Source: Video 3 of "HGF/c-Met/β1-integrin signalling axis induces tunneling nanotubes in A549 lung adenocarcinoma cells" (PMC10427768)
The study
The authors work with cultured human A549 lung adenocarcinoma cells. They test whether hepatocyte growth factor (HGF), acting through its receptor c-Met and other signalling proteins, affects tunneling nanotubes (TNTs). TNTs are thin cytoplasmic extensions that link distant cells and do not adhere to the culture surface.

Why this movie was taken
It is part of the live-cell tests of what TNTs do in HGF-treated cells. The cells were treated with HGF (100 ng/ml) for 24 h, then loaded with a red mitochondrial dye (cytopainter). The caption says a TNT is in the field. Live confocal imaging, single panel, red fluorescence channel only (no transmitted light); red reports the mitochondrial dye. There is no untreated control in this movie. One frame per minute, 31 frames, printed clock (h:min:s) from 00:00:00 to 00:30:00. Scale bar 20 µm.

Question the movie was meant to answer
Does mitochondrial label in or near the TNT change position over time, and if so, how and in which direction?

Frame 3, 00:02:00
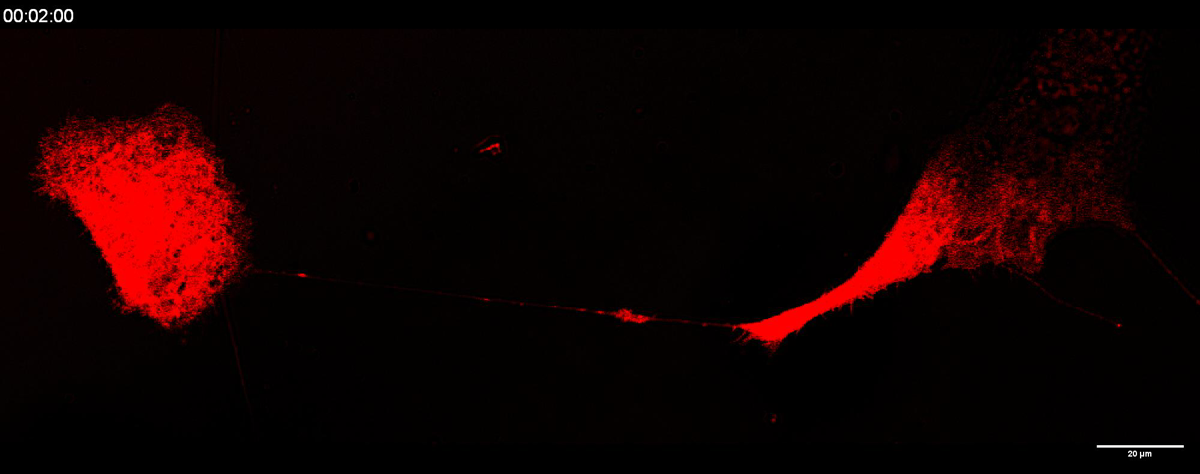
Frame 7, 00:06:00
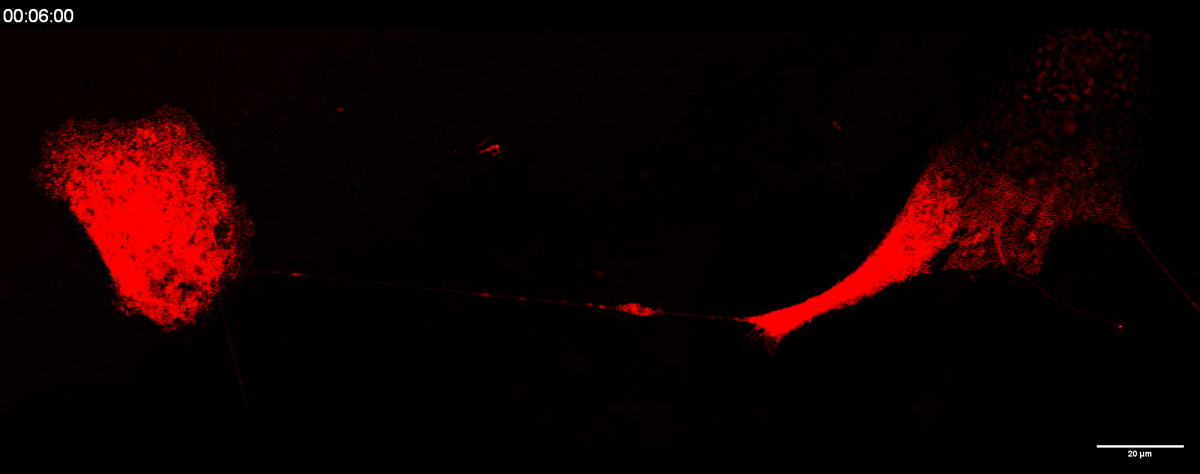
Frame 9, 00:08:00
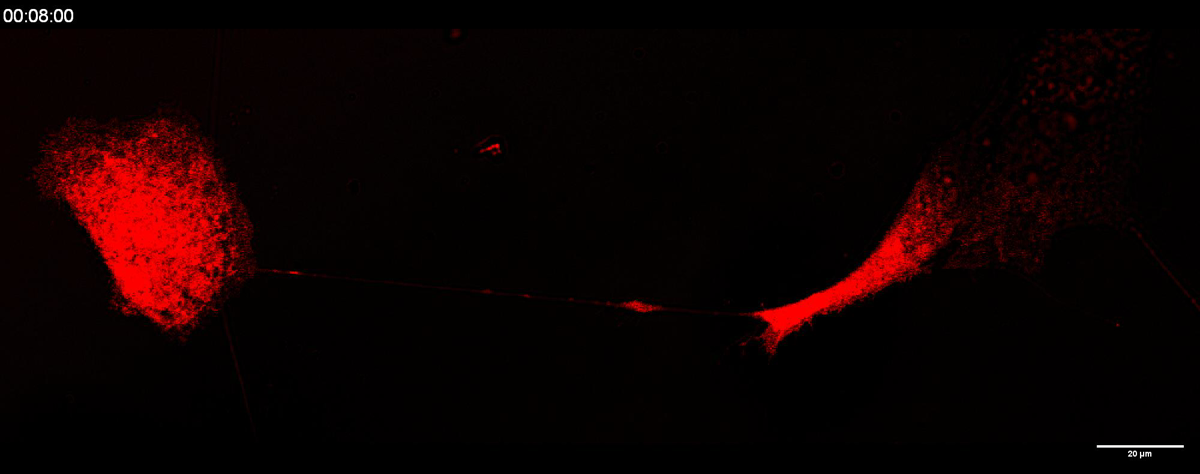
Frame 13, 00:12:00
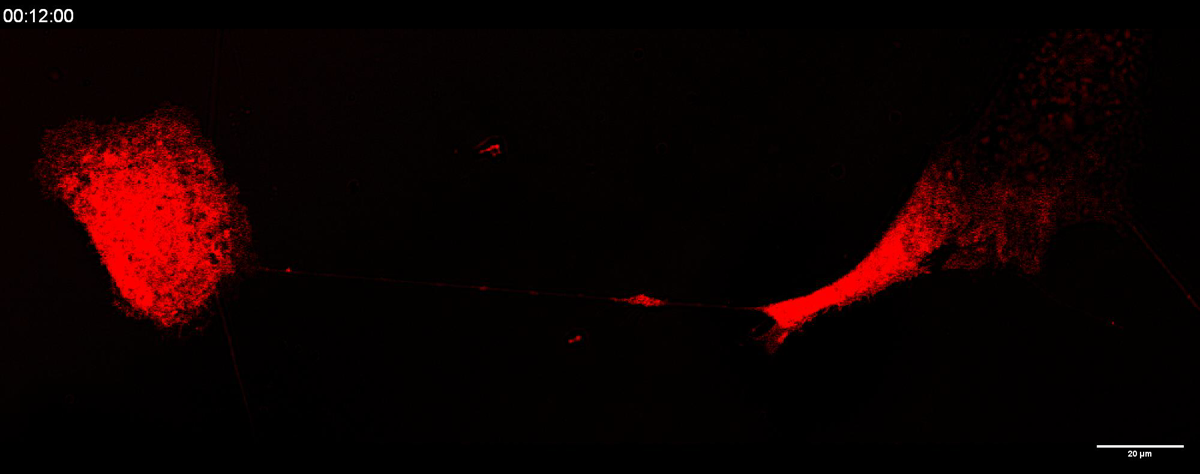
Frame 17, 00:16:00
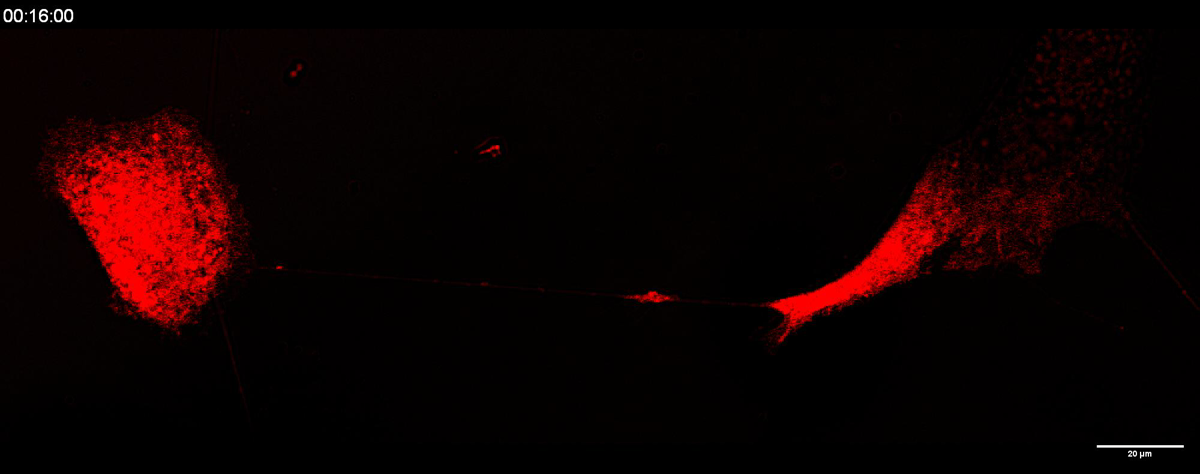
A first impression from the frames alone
Labelled bodies diverge from mid-strand toward both cells, with the slowest point near the centre. Seen: beads on the large-cell half move toward the large cell. The bead near the lone cell moves about 11 µm the other way, while the central bead stays nearly still until about 17 min and fixed debris holds its place. One trailing bead (about 19 µm) outruns both the bulge and the retracting tip (about 12 µm each). From 21 to 30 min the label advances with little tip movement. Uniform stretching is therefore excluded on this half. Inference: the strand may be two protrusions meeting end to end, an antiparallel bundle, or one tube whose membrane and cortex are reeled in by both cells. If both cells reel it in, the middle should lose material and thin, which could precede breakage. One-way donor-to-recipient delivery does not describe this pattern.

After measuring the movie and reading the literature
Nanotube contents part mid-way in opposite directions
In one thin bridge between two lung cancer cells, specks on the left half creep toward the left cell, specks on the right half creep the other way and pile up at a swelling before the right cell, and a speck near the middle hardly moves at first, so one-way delivery does not describe this bridge.

The pattern is real in one strand, did not repeat in the one other strand dense enough to test, and has no tested mechanism.

The strand joins a lone cell on the left to the tapered process of a large cell on the right. Its caption and Fig 3B present it as one-way mitochondrial transfer, with an arrow on a single bead nearing the lone cell. The whole strand behaves differently.

Kymographs that follow the strand as it swings show a fan of tracks. Of 13 features, the five on the left drift toward the lone cell at about 0.2-0.4 µm/min and the eight on the right move the other way, up to 0.7-0.8 µm/min; three are faint and rest mainly on DIC. A bead near mid-strand is still for the first ten minutes (0.03±0.03 µm/min), then creeps right. Video 2 is the same field with DIC, and its thickenings trace the same fan while fixed dots beside it stay still. Drift and fading do not explain it.

Retraction of the large cell contributes but does not suffice. Its tip withdraws at 0.55 µm/min until frame 19, then nearly stops (0.08±0.05), while beads E and F continue at 0.5-0.7. The middle extends and the outer right part shortens: F travels 19 µm and closes on a bulge that moves 11-12 µm.

The right side is not simply reeled into the large cell. The bulge keeps its distance from the tip and features beyond it do not gain on the tip; none was seen to enter. The bulge trails fibres that look attached to the dish, so it may be a retracting adherent piece of that cell's process.

My best account, at about 45%, is bulk movement of the strand's material away from a slow middle. Oppositely directed motor transport and uneven stretching remain live rivals. Published mitochondrial speeds in nanotubes are of similar order, though that motion is saltatory. Thinning of the middle, which withdrawal predicts, was not detected in a weak test.

In Video 1 all visible features go one way; Videos 4 and 5 are too sparse.

Two-way traffic in one apparent nanotube is known and antiparallel tubes have been proposed; the paper counts bidirectional vesicle transfer in about a third of strands. What remains new is separation from a slow mid-zone in one strand. It is a caution: arrival at a cell need not mean delivery from its partner. Bleached stripes on membrane and actin, in many strands with the two cells labelled differently, would decide.

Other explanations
1. Motor transport of separate cargoes on oppositely polarised tracks: about 25%. For: two-way traffic is published, and published mean speeds of 17.5 nm/s (about 1 µm/min) and 28 nm/s are of similar order to these 0.1-0.8 µm/min, so speed cannot exclude it. Against: published motion is saltatory, these tracks look steady at one-minute sampling, and sorting by position would need a polarity switch mid-strand.
2. Uneven stretching by the retracting large cell and by the bulge: about 25%, and a likely contributor in frames 3-19. For: the middle extends; the bulge-tip distance is constant; early tip and bulge speeds are similar. Against as sole cause: F (19 µm) outruns bulge and tip (about 10-12 µm), motion continues when the tip is nearly still, and the left half moves the other way. Leftward movement of the left anchor was not measured well: the red edge shifts between 255 and 226 px as label fades, though in DIC it looks roughly fixed.
3. Drift, focus or brightness artefact: under 3%; fixed dots are still.
4. Independent random bead directions: under 3% for this strand.

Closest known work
Nearest: PMC6341166 (opened at keywords). Bundled individual nanotubes with tips from opposite directions; it proposes one-way transport in each antiparallel tube. Same: opposite directions within one apparent strand. Differs: no divergence from a slow centre; its live mitochondria moved one way at 0.05 µm/s.
PMC11011538 (opened at keywords): two-way, saltatory mitochondrial transport in B-lymphoma nanotubes. Same: opposite movement in one nanotube. Differs: exchange between cells, not separation from the middle.
PMC5833423 (opened at keywords): kinesin-driven saltatory mitochondria, 17.5 nm/s. Differs: no position sorting.
PMC6689027 (opened at keywords): retrograde movement of actin and myosin X in filopodia, 31 nm/s. Differs: single-cell filopodia, faster, no bridge.
PMC10711657 (opened at keywords): retrograde flow opposing growth in pulled nanotubes. Differs: no two-ended flow in passages read.
PMC13237313 (opened at keywords): review mentioning double filopodial bridges; no such flow in that passage.
PMC10427768 (source, opened).
Left as new: position-sorted separation from a slow mid-zone in one strand, with convergence onto a bulge.

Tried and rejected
Mid-strand thinning: not detected. One linear stretch: worse fit, and misses convergence onto the bulge. Dynamic-programming tracks of C2, X and H: jumped to brighter neighbours, discarded. Correlation velocities at x = 320-410: mostly low correlation, or pinned in DIC by the fixed dot at x = 298; not used. Feature J (x 732-742, about +0.1): a stationary line fits almost as well beside the fixed dot at 729; not counted. Chance value for sorting: withdrawn, wrong count and dependent features. Withdrawal into the large cell: not shown by distances to the tip. Generality: Video 1 is against it.

